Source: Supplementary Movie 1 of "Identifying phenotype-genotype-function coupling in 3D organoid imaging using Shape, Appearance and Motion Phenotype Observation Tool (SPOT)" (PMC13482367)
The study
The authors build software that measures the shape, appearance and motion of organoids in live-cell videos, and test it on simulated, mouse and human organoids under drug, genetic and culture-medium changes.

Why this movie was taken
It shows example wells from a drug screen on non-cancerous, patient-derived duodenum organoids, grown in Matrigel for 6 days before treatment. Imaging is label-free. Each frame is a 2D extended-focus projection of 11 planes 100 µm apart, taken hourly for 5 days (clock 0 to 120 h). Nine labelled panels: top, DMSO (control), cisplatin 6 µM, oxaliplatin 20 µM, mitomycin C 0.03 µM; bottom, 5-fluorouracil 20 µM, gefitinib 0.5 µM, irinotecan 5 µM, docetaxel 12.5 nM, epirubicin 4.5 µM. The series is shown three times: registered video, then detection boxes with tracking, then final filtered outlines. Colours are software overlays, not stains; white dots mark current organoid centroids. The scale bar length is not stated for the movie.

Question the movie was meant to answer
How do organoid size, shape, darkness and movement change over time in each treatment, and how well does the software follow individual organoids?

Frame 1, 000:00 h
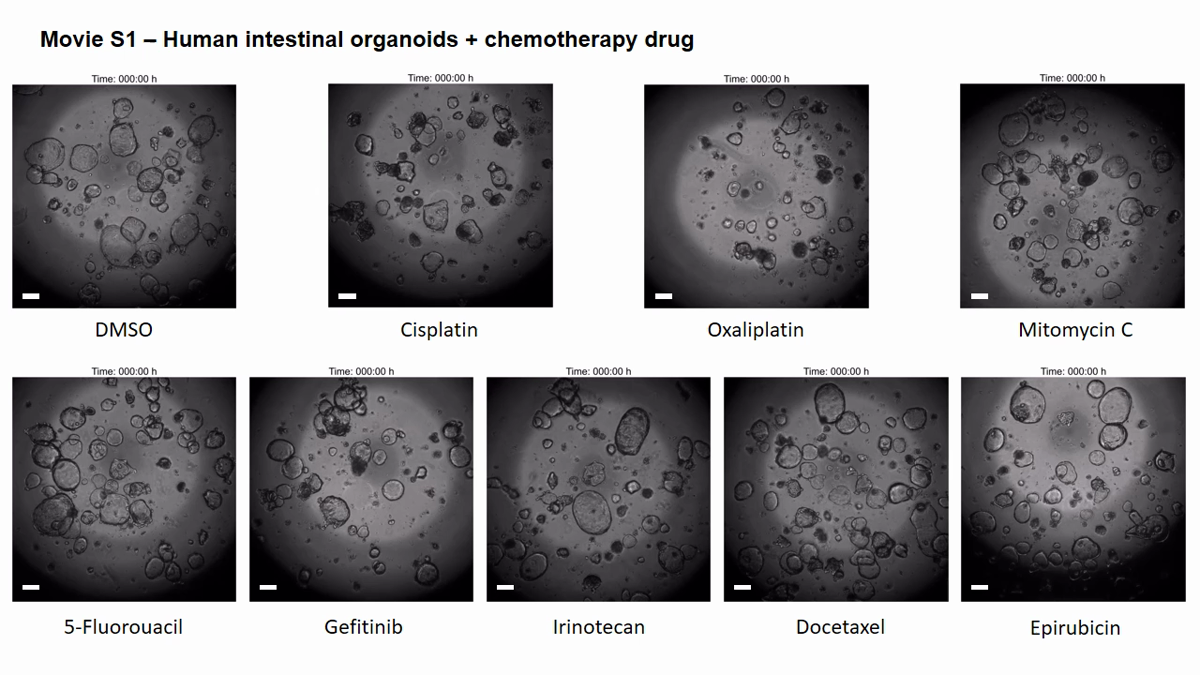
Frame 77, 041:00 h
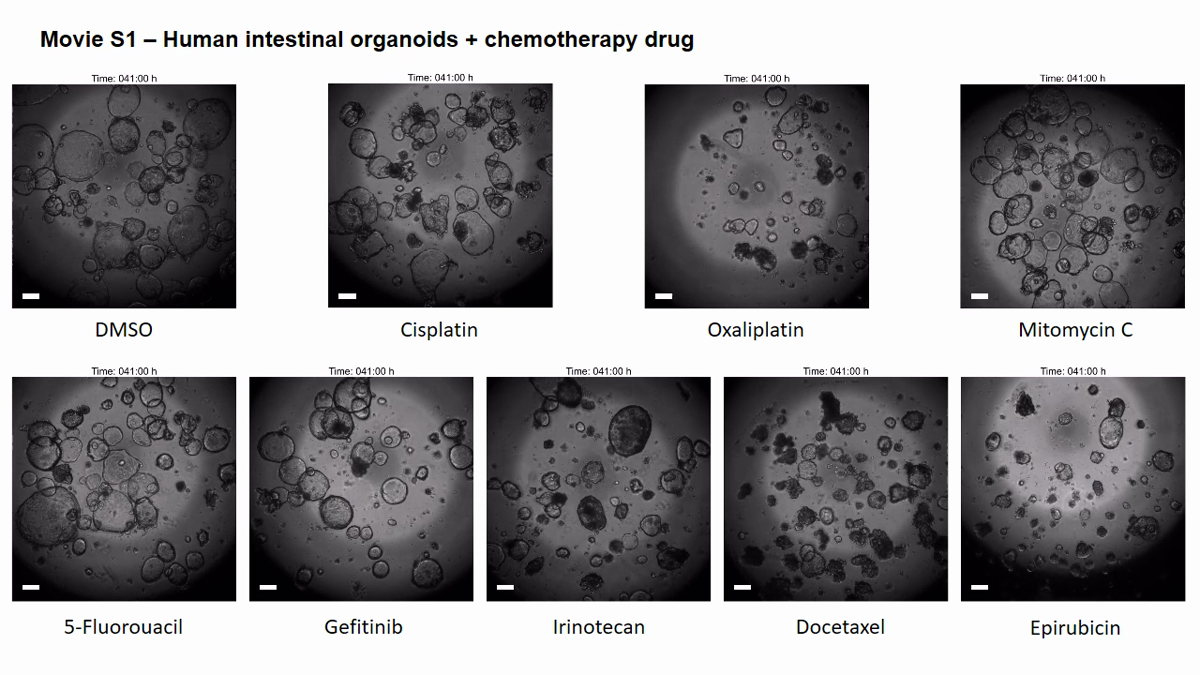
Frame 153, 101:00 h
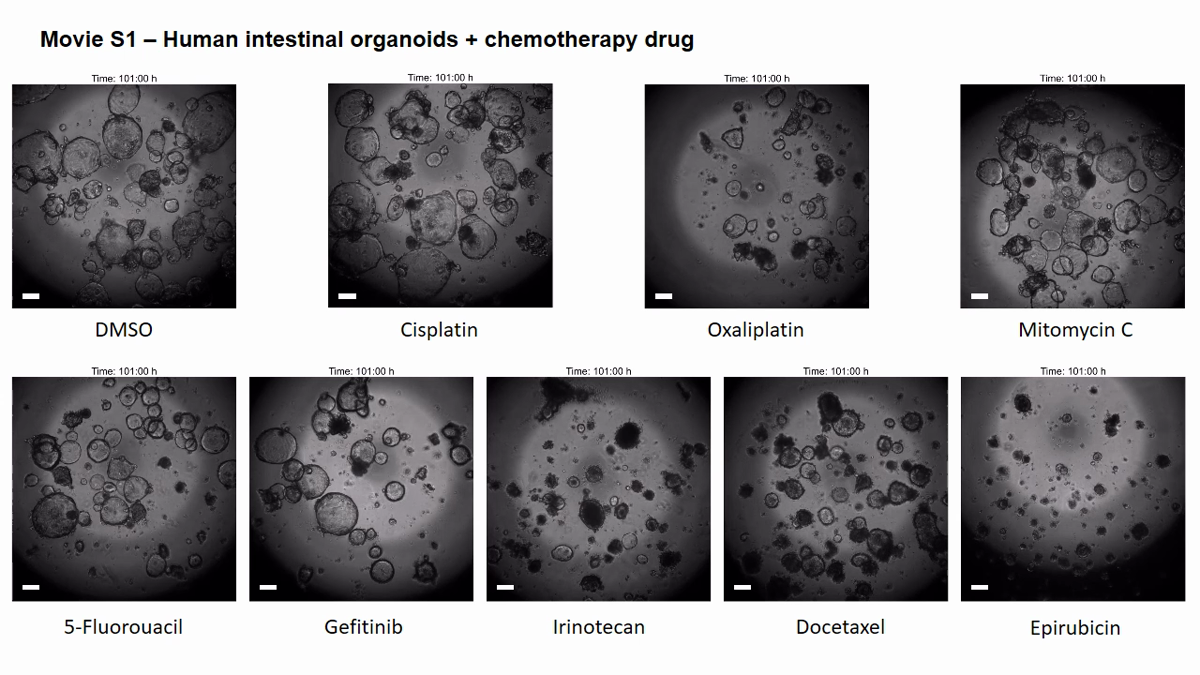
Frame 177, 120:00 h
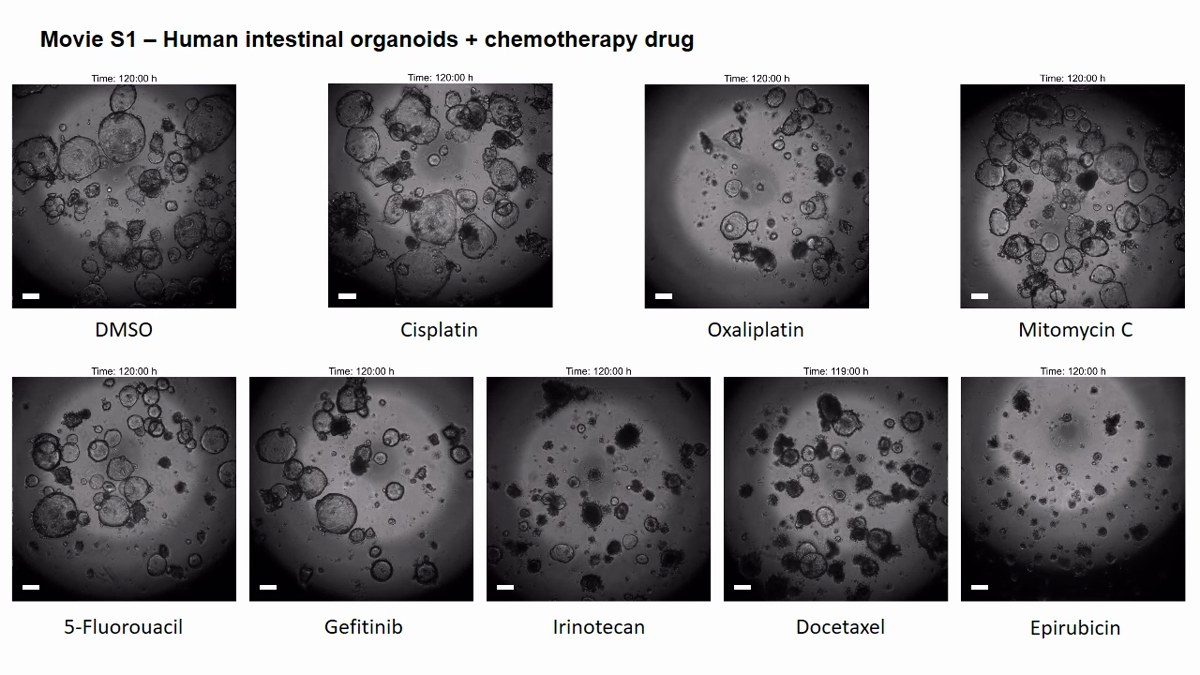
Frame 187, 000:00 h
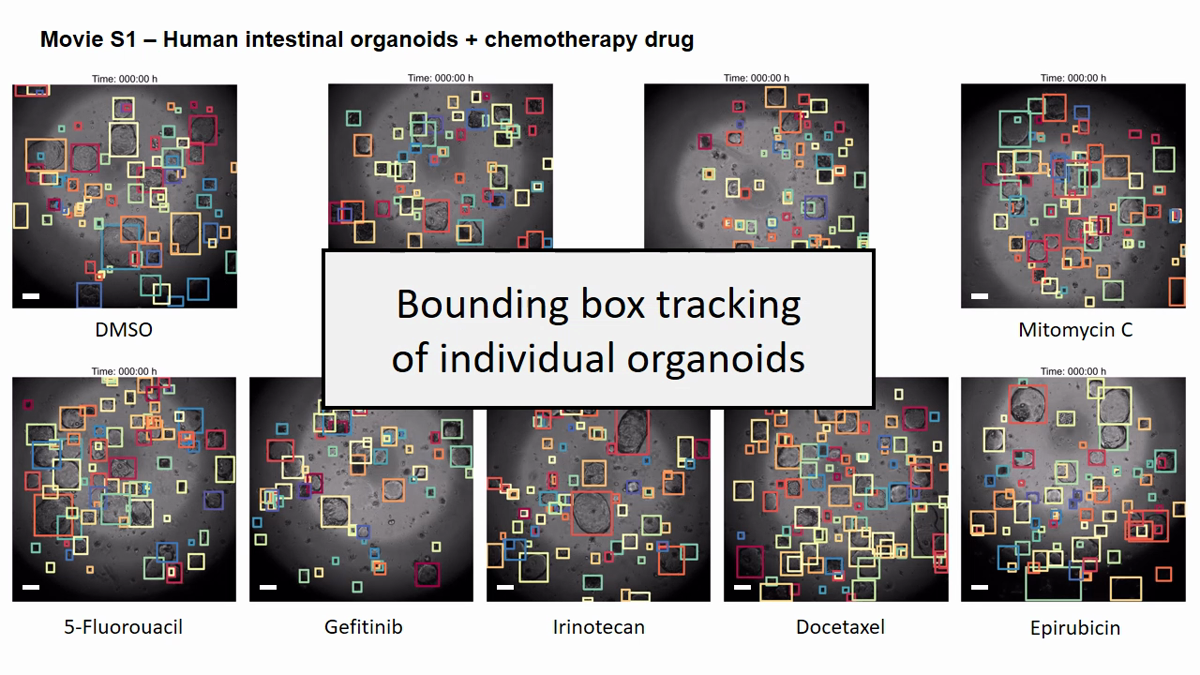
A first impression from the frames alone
A shared contraction near 3 h in separate wells, including the control. Seen, from earlier notes: an upper DMSO cyst loses nearly half its area by 3 h, both large irinotecan cysts dip by 3 h, and a gefitinib cyst contracts at 3 h and refills. Similar timing under unrelated treatments is hard to explain by drug mechanism. Inference: medium exchange, temperature, vehicle or a brief osmotic step may trigger leakage, absorption or wall contraction in all wells. If so, the first hours are a handling response and may reset the phase of later filling cycles.

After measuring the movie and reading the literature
Gut cysts collapse at scattered times, not 3 h
Fluid-filled human gut organoids in this movie do suddenly collapse and often slowly refill, but at scattered times: 7 of 101 cysts shrank sharply between 1 and 3 h against 79 of 745 in later two-hour steps, with only a weak, unreplicated hint of extra collapses in the very first hour.

Cystic human duodenal organoids in this movie behave like slowly filling balloons that now and then let go. The first reader saw such collapses near 3 h in three wells and proposed a shared handling response.

The test this claim most needs, a well that was not washed and refilled, is not in the movie, and hour-scale replication in other movies could not be run. One measurement leans towards a handling effect: in the very first hour 11 of 105 cysts lost over a fifth of their area, against 34 of 669 in seven later hours (p=0.041, uncorrected). It disappears at a looser threshold, and 14-15 h is close (9 of 96). Optical flow also peaked there, with some double counting.

The individual collapses are real. The upper control cyst lost 47% of its projected area by 3 h and outgrew its starting size by 23 h; the lower irinotecan cyst lost 41% between 1 and 3 h. The upper irinotecan and gefitinib cysts had mostly contracted by 1 h. Walls crumple while neighbours stay put.

A common time near 3 h is not there. Between 1 and 3 h, 7 of 101 cysts collapsed, against 79 of 745 in later two-hour steps. In 3 h windows the first, 15 of 105, ranks fourth of eight; the highest come at 6-15 h. Flow counts in those windows run 15, 9, 12, 15, 13, 13, 15, 10. The outlines recovered 97% of imposed shrinkages. Of 12 traced cysts, 8 grew over 0-3 h, and 7 of those collapsed later, at scattered times. Rates do vary over the day (p=0.049) and are lower after 17 h, which could reflect handling, age or drug damage.

The wells were indeed washed in PBS and refilled before filming, so a weak early effect remains possible. Vehicle is not tested well: the oxaliplatin well, with 0.4% DMSO, was quiet, but so were low-DMSO wells.

I therefore read these as largely independent cycles of filling and collapse. The scattered timing in these nine wells is measured; leak or rupture as the cause is inferred. Not every cyst recovered: one irinotecan cyst stayed small to 23 h.

The source text, Fig. 3, Supplementary Fig. 3a,b and the searched supplements do not describe the collapses. The behaviour is known: PMC7903752 reports sudden collapse, re-expansion, a rupture model and no synchrony in pancreas and bile-duct tumour organoids. Only the tissue is new.

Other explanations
1. Shared handling response peaking near 3 h. For: wells were inverted, washed in PBS and refilled with drugged medium before filming (Methods); four named cysts are smaller by 3 h. Against: 7/101 v 79/745 at 1-3 h, flat 3 h counts, 8 of 12 traced cysts growing. About 4%.
2. Brief handling response within the first hour. For: 11/105 v 34/669, and 16 flow detections. Against: p=0.041 uncorrected, not seen at >10% loss, 14-15 h is similar (9/96), median cyst grew 4% in that hour; 0/28 in cisplatin, oxaliplatin and gefitinib wells by the automatic count. No pre-handling or unhandled well, so untested as a cause. About 15%.
3. Vehicle (DMSO). Oxaliplatin has the highest DMSO for any drug listed (0.4%) but 0/8 at 0-1 h and 1/8 at 0-3 h. This is weak: n is 8 and low-DMSO gefitinib and cisplatin were equally quiet. About 2%.
4. Imaging artefact. Walls crumple and neighbours stay put; panel clocks agree. Brightness flickers, handled by local normalisation. <2%.
5. Selection of cysts large at time 0, which can mainly shrink: probably contributed to the first reader's list; re-seeding in each window avoids it.

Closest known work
PMC7903752 (opened, passages only): long-term imaging of mouse pancreas and human cholangiocarcinoma organoids. Same: inflation, sudden collapse, re-expansion ('size oscillation'), rupture model, and 'nor did we observe any synchronised oscillation behaviour between the organoids within one culture'. Differs: other tissues; no events in its first 80 h; drops last 30 min to 2 h, while some cysts here stay collapsed about 10 h. Left as new: only the same behaviour in human duodenal cysts under drugs.
Not opened, abstracts only: PMC8664257 (Hydra osmotic inflation and deflation), PMC12807866 (permeability and lumen pressure in pancreatic organoids), PMC11999871 (lumen volume and intestinal organoid shape).

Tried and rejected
Raw flow counts per kept interval showed 16 at 0-1 h and 15 at 1-3 h, but steps differ in length and some cysts are double-counted. Equal 3 h windows and equal 2 h steps show no excess; equal 1 h steps leave a weak one at 0-1 h, so my earlier statement that equal windows remove the excess was too strong. Flow under-read some large collapses. A check stopped from memory after 28-31 h (9/79 lost >20%), so outline rates beyond that were not measured. Power in a check (97% for a doubling, 60% for 1.5-fold) applies to the 3 h windows at a 13.8% base rate, not to 1 h steps.

